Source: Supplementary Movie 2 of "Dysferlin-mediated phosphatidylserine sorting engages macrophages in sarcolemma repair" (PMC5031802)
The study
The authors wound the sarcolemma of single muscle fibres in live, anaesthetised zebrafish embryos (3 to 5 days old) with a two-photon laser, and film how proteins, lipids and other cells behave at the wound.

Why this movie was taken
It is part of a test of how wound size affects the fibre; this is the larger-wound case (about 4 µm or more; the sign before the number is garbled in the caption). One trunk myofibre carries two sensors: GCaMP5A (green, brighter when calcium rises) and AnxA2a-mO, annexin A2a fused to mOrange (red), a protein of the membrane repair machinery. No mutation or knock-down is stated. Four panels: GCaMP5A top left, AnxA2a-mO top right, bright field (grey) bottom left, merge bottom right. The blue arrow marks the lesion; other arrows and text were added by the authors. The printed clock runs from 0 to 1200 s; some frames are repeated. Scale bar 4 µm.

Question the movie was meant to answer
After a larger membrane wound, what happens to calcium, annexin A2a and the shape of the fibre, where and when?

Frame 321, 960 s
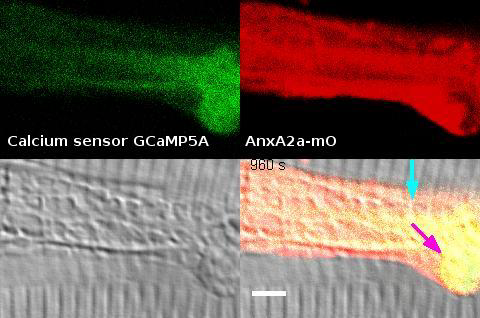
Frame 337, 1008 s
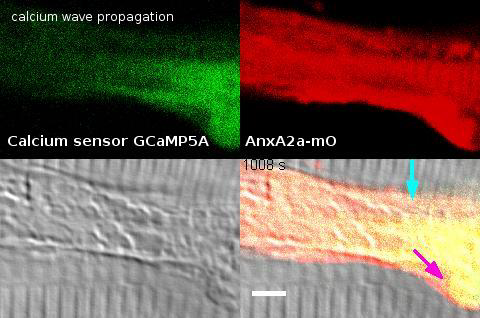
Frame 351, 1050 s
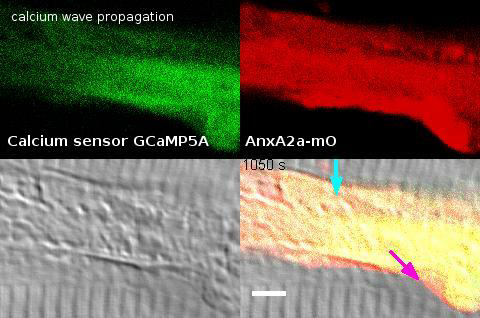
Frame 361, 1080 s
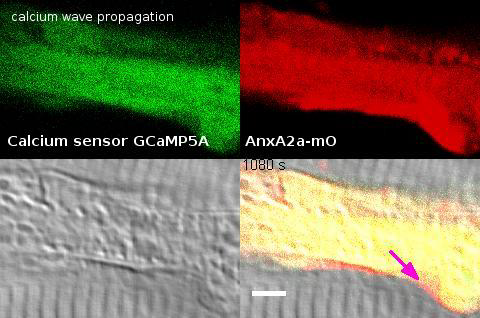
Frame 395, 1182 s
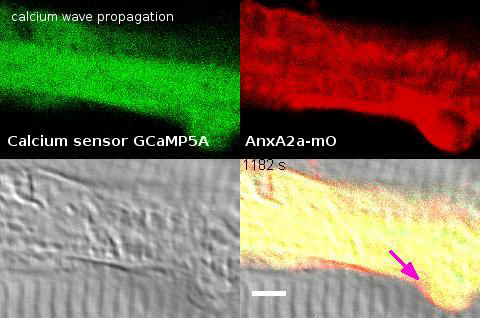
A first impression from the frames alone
Slow calcium front accelerates while moving against the pull on the cytoplasm, and shortening moves with it. Seen: from about 990 s, strong GCaMP5A signal advances from the mass through trailing cytoplasm that had dimmed. Its speed rises from roughly 0.1 to 0.3-0.4 µm/s by 1080 s, while structures ahead of it are hauled toward the mass. Shortening appears first near the mass and later farther out. Known: simple diffusion from a fixed source slows and weakens with distance, and classical store-release waves are much faster. Inference: calcium is added along the path, by sensitised store release or by strain opening membrane. A contraction-calcium feedback, in which each newly contracting stretch strains the next, would explain both the acceleration and the co-moving shortening. The authors label a calcium wave, but not its acceleration or its mechanical coupling.

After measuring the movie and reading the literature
Slow calcium front and shortening spread together
In the one fatally wounded zebrafish muscle fibre filmed with a calcium sensor, a very slow calcium front crept back along the fibre, its main rise roughly doubling in speed, while a band of shortening travelled with it; what drives the front was not tested.

First the limits. Everything here is one fibre, the only large-wound fibre with a calcium sensor (1 of 1). The tests of cause (blocking contraction or store release, removing outside calcium) cannot be run on a movie, and diffusion from a rising source was not simulated.

What is seen: the fibre gathers a bright, calcium-rich mass that slides right while the cytoplasm behind it dims (green 81 to 42 between 240 and 960 s). From about 985 s a bright front moves back through the dim cytoplasm and fills the field by about 1100 s. The red protein signal stays flat meanwhile, so this is not focus.

The front speeds up, but only in its main rise. At half-maximum it travels 0.19-0.26 µm/s near the mass and 0.37-0.47 µm/s farther away, in 5 of 5 lanes of this fibre; the 70% level agrees. Following the tissue, which was moving the other way at about 0.04 µm/s, gives 0.11-0.17 rising to 0.34-0.38 µm/s in 3 of 3 bands. At the 20% level only 3 of 5 lanes speed up and 2 slow down; the foot in the central band is near constant, about 0.2 µm/s. So part of the speed-up is the main rise catching up with its foot.

Shortening travels with it. Segments shorten by 12-29%, broadly from the mass outwards. In the central band half the shortening is done about 18 s before calcium is half-maximal, and level with the 25% point. With 6 s sampling and 4 µm windows, which starts first is unresolved.

What is inferred: simple diffusion from a fixed source fits poorly, which favours calcium being added or no longer cleared along the way. A rising source and the saturating sensor keep the passive reading open. The proposed loop, where each contracting stretch strains the next, predicts stretch ahead of the front. Dense tracking finds none at 11 of 11 time points; against that, two template segments lengthened by about 3%. Tension without visible stretch remains possible.

The small-wound control shows no spread.

The authors report the influx, contraction and wave, and propose store release in the review file, with no speed, strain or timing in what I read. The feedback idea is already in print as an untested hypothesis for toxin-damaged muscle. Waves in dying heart cells run at a constant 118 µm/s, a much faster event. What is left is quantitative: a slow front whose main rise speeds up, with shortening moving along its foot, in one fibre.

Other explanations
1. Passive spread from a rising source with buffers filling, about 25%. For: slow speed, open wound, near-constant foot, sensor nonlinearity can speed up a threshold. Against: weak tests of; not simulated.
2. Contraction-calcium feedback by strain on the next stretch (first reader), about 10%. For: co-moving shortening, half-time 18 s before calcium half-maximum, acceleration. Against: fitted length-change rate ahead is negative at 11 of 11 time points from 990 to 1050 s (-2 to -15 %/min; some of this may be window blur), and far seeds (x=40-120 px) show -5 to 0% length change since 960 s. Conflicting: two template segments ahead of the front lengthened by about 3% between 930 and 1002 s, and the leftmost segment seemed to double, but its left point was held at the image edge, so I discount that one. Tension without visible stretch, or stretch outside the field, is not excluded.
3. ATP loss with rigor, calcium following shortening, about 7%. For: shortening leads half-maximum calcium. Against: it is level with the 25% point; no ATP readout.
4. Artefact (drift, focus, bleaching, display), about 3%: red channel flat over the passage of the front, neighbour-corrected speeds equal.

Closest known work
PMC5031802 (opened, passages): same fibre; wave, secondary influx and contraction reported; no kinetics.
PMC11096208 (opened, passages; nearest for the idea): toxin-damaged muscle; calcium influx causes hypercontraction, which may stress and rupture undamaged sarcolemma and expand the damage, stated as a hypothesis to be explored; cites intravital slow myofibril retraction. Different: no calcium front measured in the passages read, toxin instead of laser.
PMC9842683 (opened, passages): permeabilised rat heart cells; repeated agonal waves at a constant 117.8 µm/s, about 300-1000 times faster; contraction bands persist when waves are blocked, not when contraction is arrested.
PMC7895973 and PMC12143780 (search abstracts only): modelled calcium spread after laser wounds in MCF7 cells; mechanical extending wave in twitching muscle at metres per second.
Left as new: numbers only, the 0.1-0.4 µm/s speed-up of the main rise and shortening moving with its foot, in one fibre.

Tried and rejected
Focus or thickness change: rejected by the flat red channel. Drift: real, but speeds unchanged after neighbour correction. Threshold choice: speed-up in 5 of 5 lanes at the 50% and 70% levels, 3 of 5 at 20%. Stretch ahead: not found in dense tracking, up to about 3% in two template segments. Dense tracking near x=130-170 px is unreliable before about 984 s (neighbouring length changes of +43% and -14%), so no claim there. First strain script crashed and was rerun. Last literature search refused, so the literature check is limited to the nine searches that ran. Not run: rising-source simulation; repeat of the shortening lag in other bands.

